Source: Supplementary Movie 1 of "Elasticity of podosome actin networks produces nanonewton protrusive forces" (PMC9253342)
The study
The authors use cryo-electron tomography, quantitative filament analysis and modelling to ask how podosomes, submicrometric actin structures at the basal membrane of human macrophages, generate protrusive force. A podosome has a core of actin filaments surrounded by an adhesion ring.

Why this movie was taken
It is live-cell background for the tomography, showing podosomes in a whole living cell. It shows one primary human monocyte-derived macrophage, with no drug treatment stated, transfected about 4 h before imaging with Lifeact-GFP, which labels F-actin. The movie description also lists Paxillin-GFP, but the methods mention only Lifeact-GFP with or without Zyxin-mCherry, so the second label is uncertain. Single panel, random illumination microscopy (100x objective), one signal in false colour, apparently from dark blue/purple (low) through orange to near white (high). Reconstructed at 1 s intervals from 0 to 164 s; clock at top left. Scale bar 5 µm.

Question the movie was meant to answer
How is F-actin at podosomes distributed over the basal surface of a living macrophage, and how does it change over time?

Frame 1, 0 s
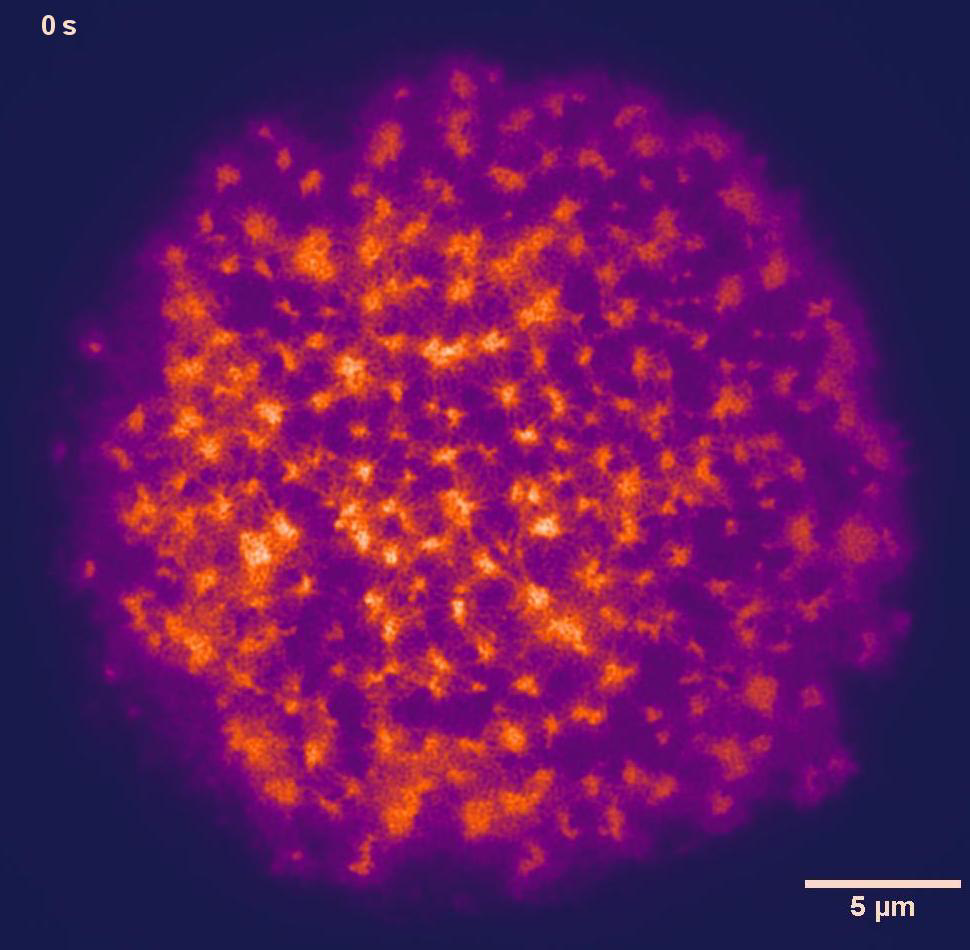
This human macrophage is resting on a flat surface that it is probably probing with podosomes. In each podosome, from other work, Arp2/3-nucleated branched actin polymerises against the ventral membrane and pushes down. A surrounding ring of integrins, paxillin, vinculin and talin anchors the cell and bears the counter-pull, transmitted by lateral actin cables and myosin II. Cores turn over within minutes, and their actin content and stiffness oscillate over tens of seconds, so 164 s at 1 s intervals should catch fluctuations and some assembly and loss.

At time zero the cell already has a mature, cell-wide podosome array. Well over a hundred Lifeact-rich foci, mostly submicrometre and one to two micrometres apart, cover a rounded footprint about 27 µm across. Fine filaments radiate from many cores and link neighbours, most clearly mid-cell, which fits the lateral network that couples podosomes mechanically. Cores differ in F-actin content, probably because they are at different phases of growth or oscillation; some sit fused or in clusters, perhaps dividing or merging. Toward one flank and the rim, the foci are dimmer and more diffuse, from less actin or less close membrane contact. Adhesion rings cannot be separated here: with one signal and paxillin uncertain, I read it as mainly F-actin.

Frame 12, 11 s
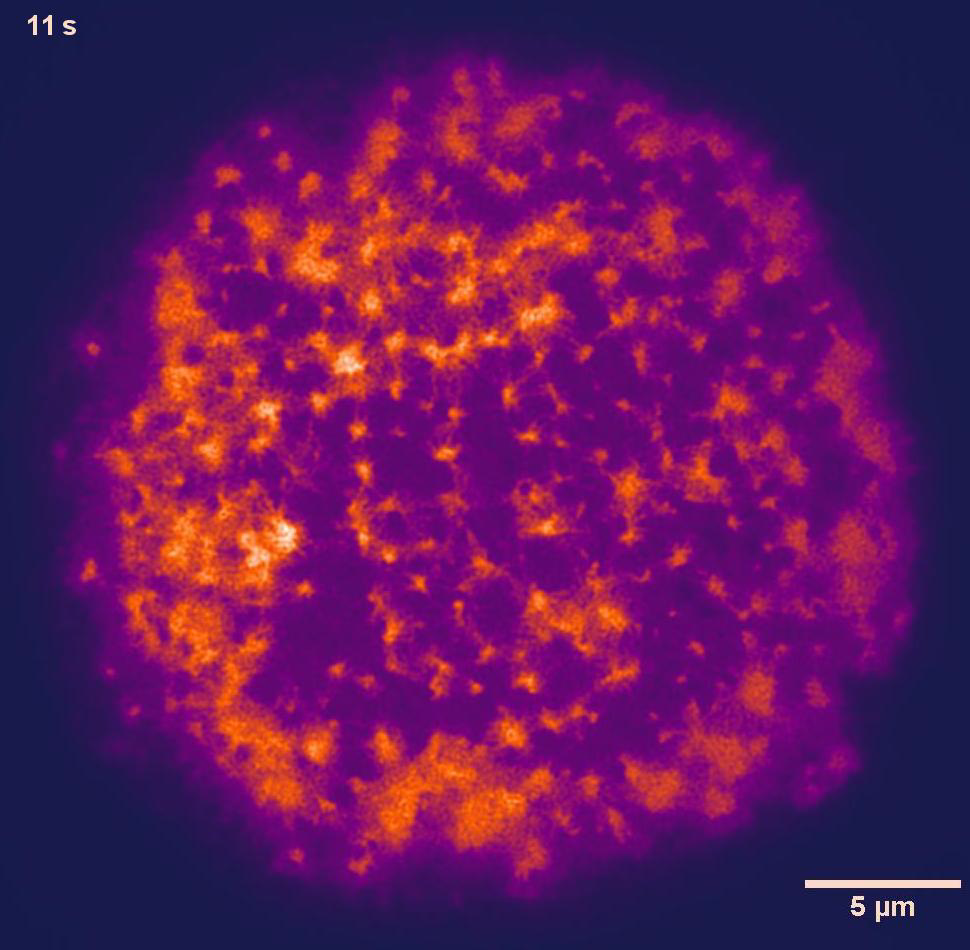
The macrophage is shifting F-actin from its mid-cell to its edge, with neighbouring podosomes changing together. The loss is already under way in the first seconds. It starts slightly earlier beside the brightest pair of podosomes but soon covers the whole mid-cell, which has lost about a third of its F-actin by 11 s. Cores and the mesh between them fade in parallel. Most cores stay in place but become smaller and weaker, still joined by a few fine filaments, and a few small foci disappear. Over the same seconds, F-actin rises by roughly a quarter near the rim and accumulates between and over cores on the opposite side of that pair, partly merging them.

The cell's total signal falls by less than 2%, so this is redistribution rather than bleaching. The central loss probably reflects net disassembly of short-lived branched actin, while nucleation rises nearer the edge; part could be ventral membrane lifting. In dendritic cells, neighbouring podosomes fluctuate together but distant ones do not (PMC5062568), with a coordination length near 3 µm (PMC10202956). Loss across the whole mid-cell almost at once is wider than that, so a cell-wide signal acting on RhoA or Arp2/3 is a better guess than neighbour-to-neighbour coupling. The nearly fixed outline suggests internal remodelling.

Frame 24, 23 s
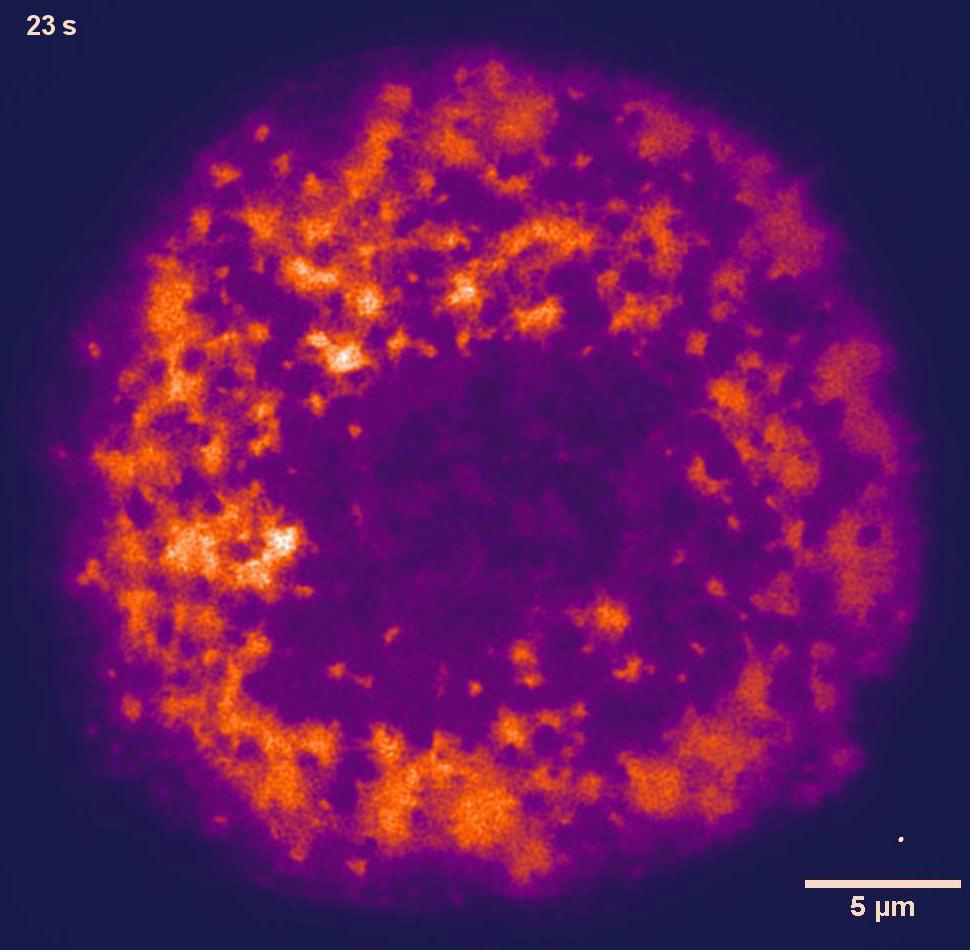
The macrophage is dismantling the podosomes across its mid-cell, leaving an irregular actin-poor zone roughly 14 µm across inside a surviving peripheral band. Mesh and cores go together: cores shrink in place to points, moving only about 0.1 µm, while fine links vanish alongside them. Most are gone by about 20 s. Larger clusters and those near the border last longer, and a few still stand on the side nearest the rim at 23 s.

Shrinkage without travel favours local disassembly, probably as Arp2/3 nucleation falls while cofilin-type severing continues. Faint, diffuse F-actin remains where clusters stood, so the ventral membrane lifting could still contribute. The middle of the zone is half-cleared only about 3 s before its edge, some 4 µm away. That is far faster than the actin rings that expand at about 2.4 µm/min in macrophages attempting to engulf a flat surface (PMC12111861), so a near-synchronous trigger, or sudden loss of mechanical support, fits better than an actin wave travelling outward. Peripheral actin keeps rising and broadens in several patches, perhaps using freed monomer, and the cell margin creeps outward by about 0.3 µm over this interval.

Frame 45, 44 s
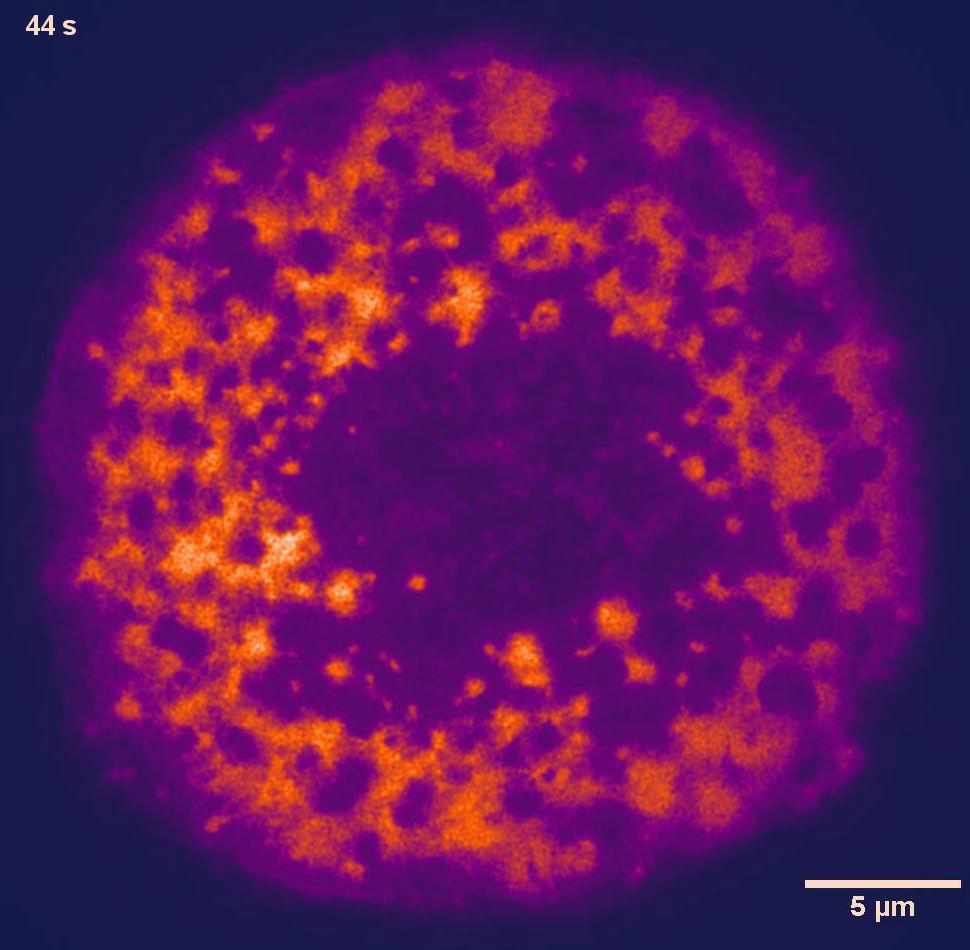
The macrophage has stopped clearing its centre and is starting to rebuild podosomes at the edge of the cleared zone. Beside the brightest inner cluster, a new F-actin focus appears by about 26 s and grows in place to roughly 1 µm. A smaller one follows farther in by about 32 s, on the spot where a core had faded away some ten seconds earlier, and surviving cores on the opposite side of the zone enlarge. This is probably renewed Arp2/3 nucleation. Growth at fixed sites shows that the membrane there is still near the substrate, which weakens the lifting explanation, at least at this margin.

Meanwhile the peripheral band becomes a net: rounded actin-poor gaps, some nearly 2 µm wide, open and enlarge within formerly continuous patches, while F-actin remains around them. Local disassembly between podosomes is likely, but vesicles or raised membrane could also exclude actin. The thin, F-actin-poor margin goes on advancing, by about 0.2-0.3 µm around most of the cell and 0.5 µm on one flank, mostly by 34 s. The flank now lies nearly 1 µm beyond its starting position. Spreading on all sides fits modest lamellar protrusion accompanying the clearing.

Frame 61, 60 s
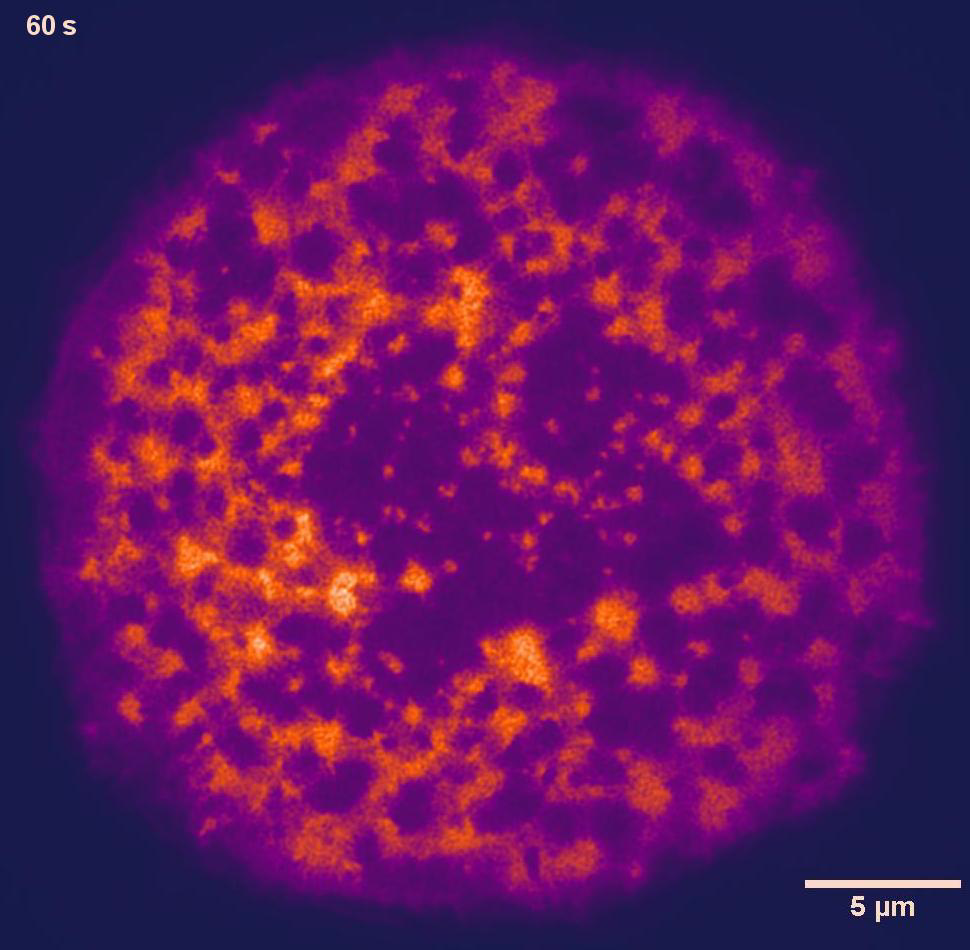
The macrophage is now building new podosome cores inside the cleared zone itself. From about 45 s, Lifeact puncta appear well away from the surviving cores, first along a broken arc running from one border into the centre. By 55-60 s the earliest have grown in place to roughly 0.5-0.8 µm and others dot the flanking areas. Because they appear separately rather than budding or travelling from the border, local Arp2/3 nucleation is likely, probably at membrane regaining its nucleators after a refractory phase. It also shows that central membrane is near the substrate, further weakening lifting as the main cause of clearing. Most young cores lack visible links, so cores probably form first and connect later.

The older inner-edge core keeps enlarging, while the peripheral net thins and its broad patches fragment. Fine filaments now show between some of those remnants. The rim loses about 15% of its F-actin as the centre gains, while the whole-cell signal falls only about 2%. Bleaching therefore explains little of the rim's dimming, and a renewed exchange between regions, perhaps through competition for monomer, is more likely.

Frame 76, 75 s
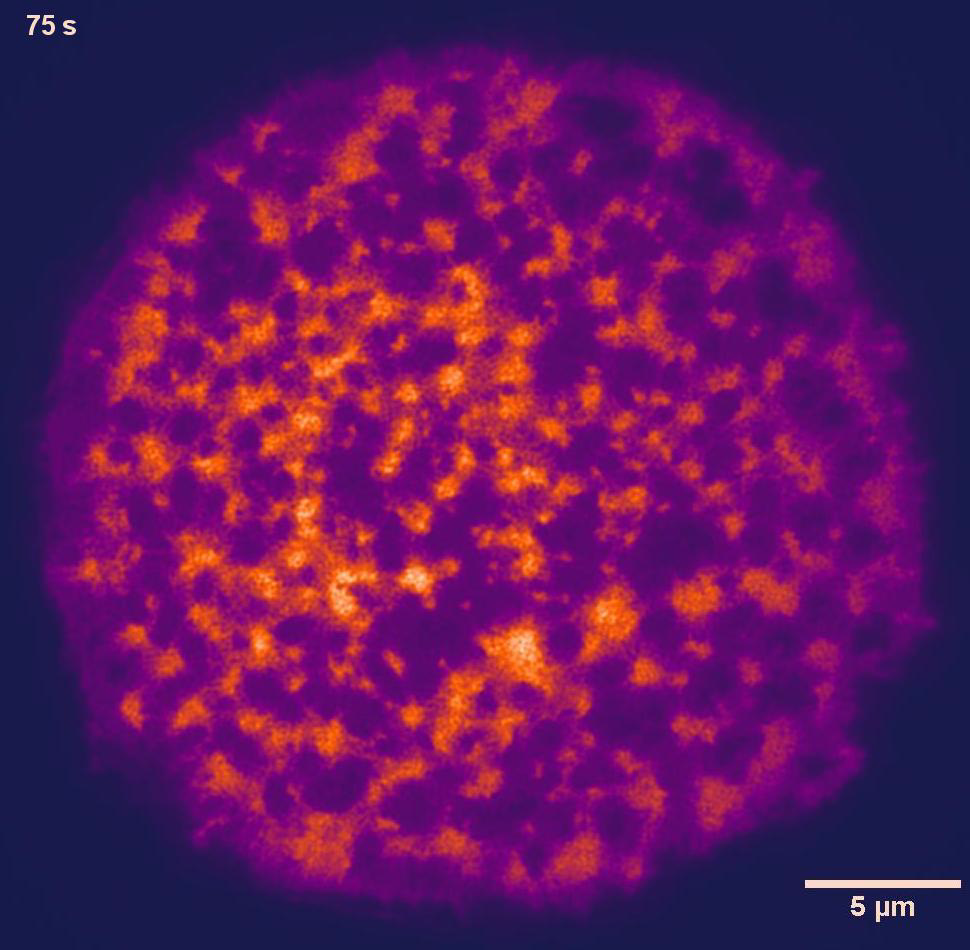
The macrophage has largely repopulated its cleared centre with podosome cores, and is now connecting them. Puncta seen at 60 s grow in place, many reaching roughly 0.5-1 µm by 68-70 s, and close neighbours merge into short chains or branched clusters. Diffuse F-actin and fine links then fill in between cores, mainly on the side beside the older border. That order supports my guess that cores form first and connect later. Few cores return to the sites of lost ones: about one in seven lies within 0.25 µm of a core present at the start, little more than chance, so the membrane seems to keep no fixed template.

Refilling is uneven: pockets next to the largest surviving clusters still hold only sparse, small foci, perhaps because those clusters compete for actin or nucleators, or because the membrane there is still refractory. One bright border cluster opens into a C shape by about 65-68 s, so local loss continues inside older actin.

The peripheral net breaks into separate patches as the centre recovers, again fitting exchange between the regions. Regrowth is slower than loss: clearing took about 20 s, whereas 45 s after its minimum the centre has regained roughly 85% of the F-actin it lost.

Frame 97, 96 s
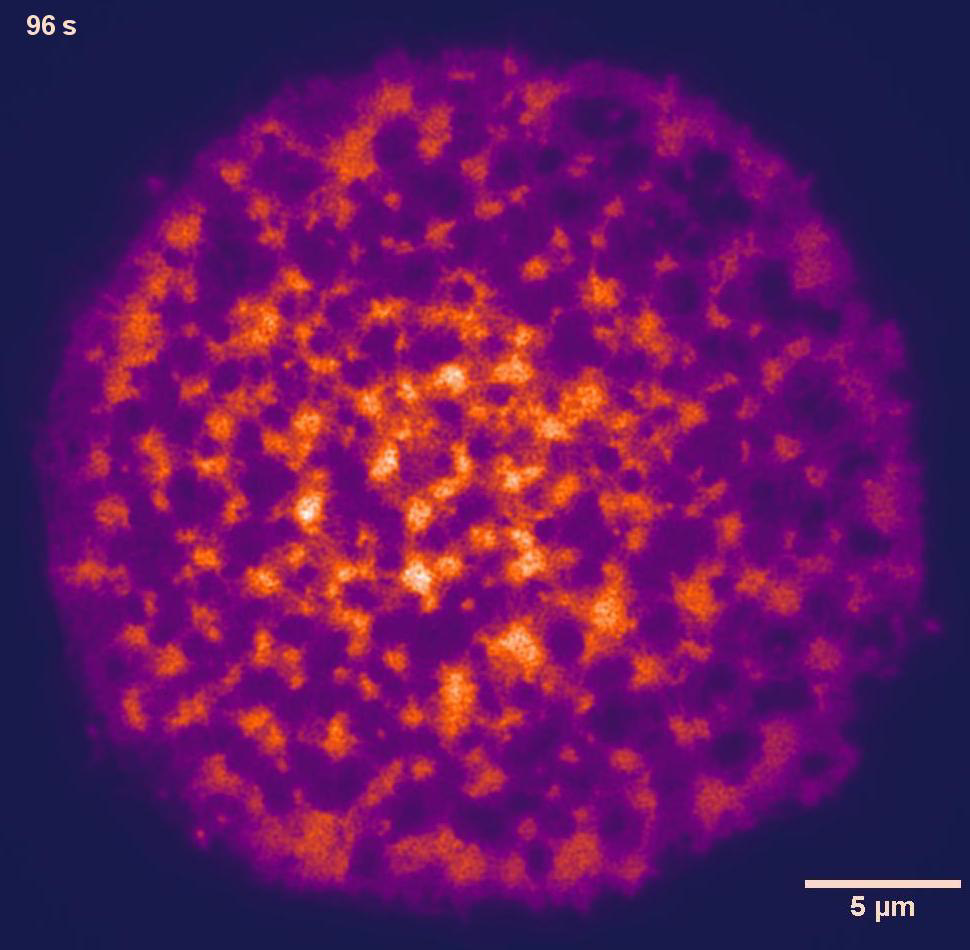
The macrophage is strengthening its rebuilt central podosomes while the mesh at the older border is being dismantled. Central cores gain F-actin without moving, several becoming compact and among the richest in the cell by 86-96 s, and the centre as a whole now holds more F-actin than at the outset. One elongated focus concentrates its actin at one end rather than thickening evenly. Continued Arp2/3 polymerisation at favoured sites is likely, although actomyosin contraction could also compact a core.

Diffuse F-actin and fine links now fill the space between cores on the far side of the centre, while the mesh at the earlier-refilled border thins, leaving more isolated cores. The C-shaped cluster there wastes to a weak arc and then fragments. The actin-rich zone thus shifts through local gain and loss, not by podosomes migrating. The middle of the cleared zone recovered no later, on average, than most of its edge, so a front travelling inward is not evident.

The pocket beside the large surviving clusters remains poor in cores, yet thin filaments reach into it, so links can here extend ahead of new cores, qualifying my core-first reading. One rim patch enlarges, so peripheral loss is not uniform and bleaching alone cannot explain it.

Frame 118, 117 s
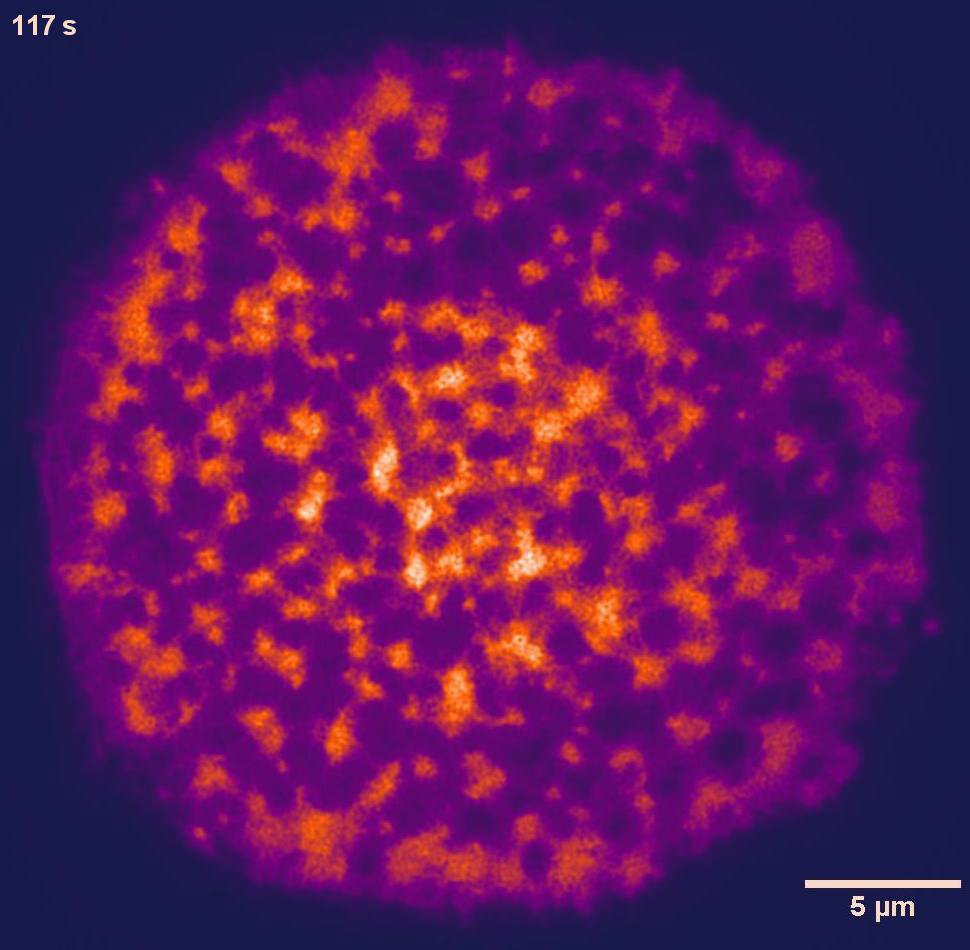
The macrophage is holding its rebuilt central podosomes while remodelling them one by one, more slowly than during the earlier clearing. Most F-actin-rich cores stay in place, which fits polymerisation and disassembly near balance, but neighbours now diverge. One core in the middle of the island fades into diffuse actin, a small one becomes distinct in the nearby mesh, and the core on the island's lower margin enlarges. Such local differences suggest that each core's own nucleation and load now matter alongside any cell-wide wave.

Toward the older borders, small foci and fine links continue to disappear, leaving rounded gaps and compact, isolated clusters, so the dense mesh retreats to the centre. Several rim patches on that side gain actin slightly, perhaps starting another exchange between centre and edge.

One large old cluster beside the core-poor pocket weakens and becomes lobed, yet the pocket stays unfilled. Competition from that cluster is therefore a less complete explanation; missing nucleators, poor membrane contact or an excluding organelle remain possible.

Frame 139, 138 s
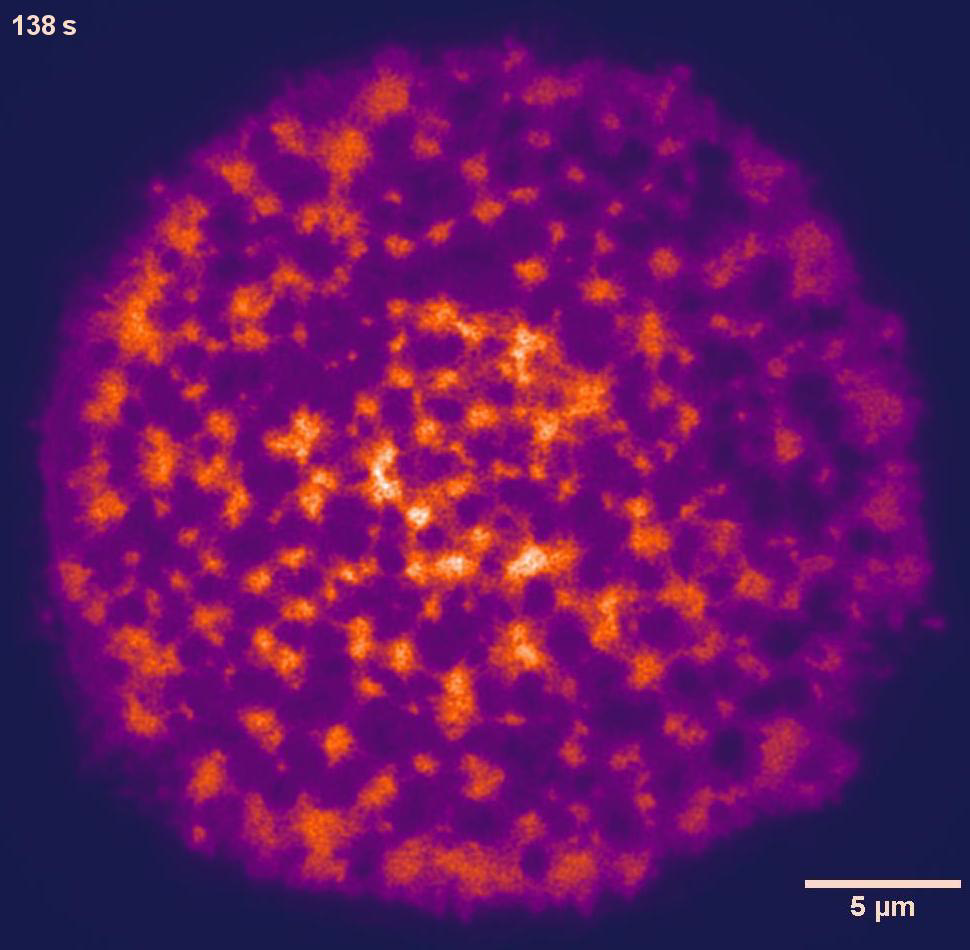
The macrophage is keeping its central podosome island in place while some cores fade and the links between them thin. At the island's lower edge, one F-actin-rich core loses nearly a quarter of its actin steadily through the interval, while a neighbour just over 1 µm away gains only slightly. Neither core travels, so local disassembly is the main event; transfer of monomer or load to the neighbour is possible but would account for little. An upper core loses about a third, and one of the richest bends into a crescent. The earlier C-shaped cluster fragmented, so this could be the start of division or loss, but it remains intact here.

As the mesh thins, several mid-island cores stand out more clearly. Toward the old border, a few small foci strengthen, including cores edging the first core-poor pocket, whose middle stays empty, so loss there is no longer uniform.

A second gap opens toward that border. The mesh there disappears, the cluster beside it becomes lobed and loses about a quarter of its F-actin, and thin links crossing the gap break into dots and largely vanish. Links therefore do not guarantee new cores. Rim patches change little, so no second cell-wide exchange is evident yet.

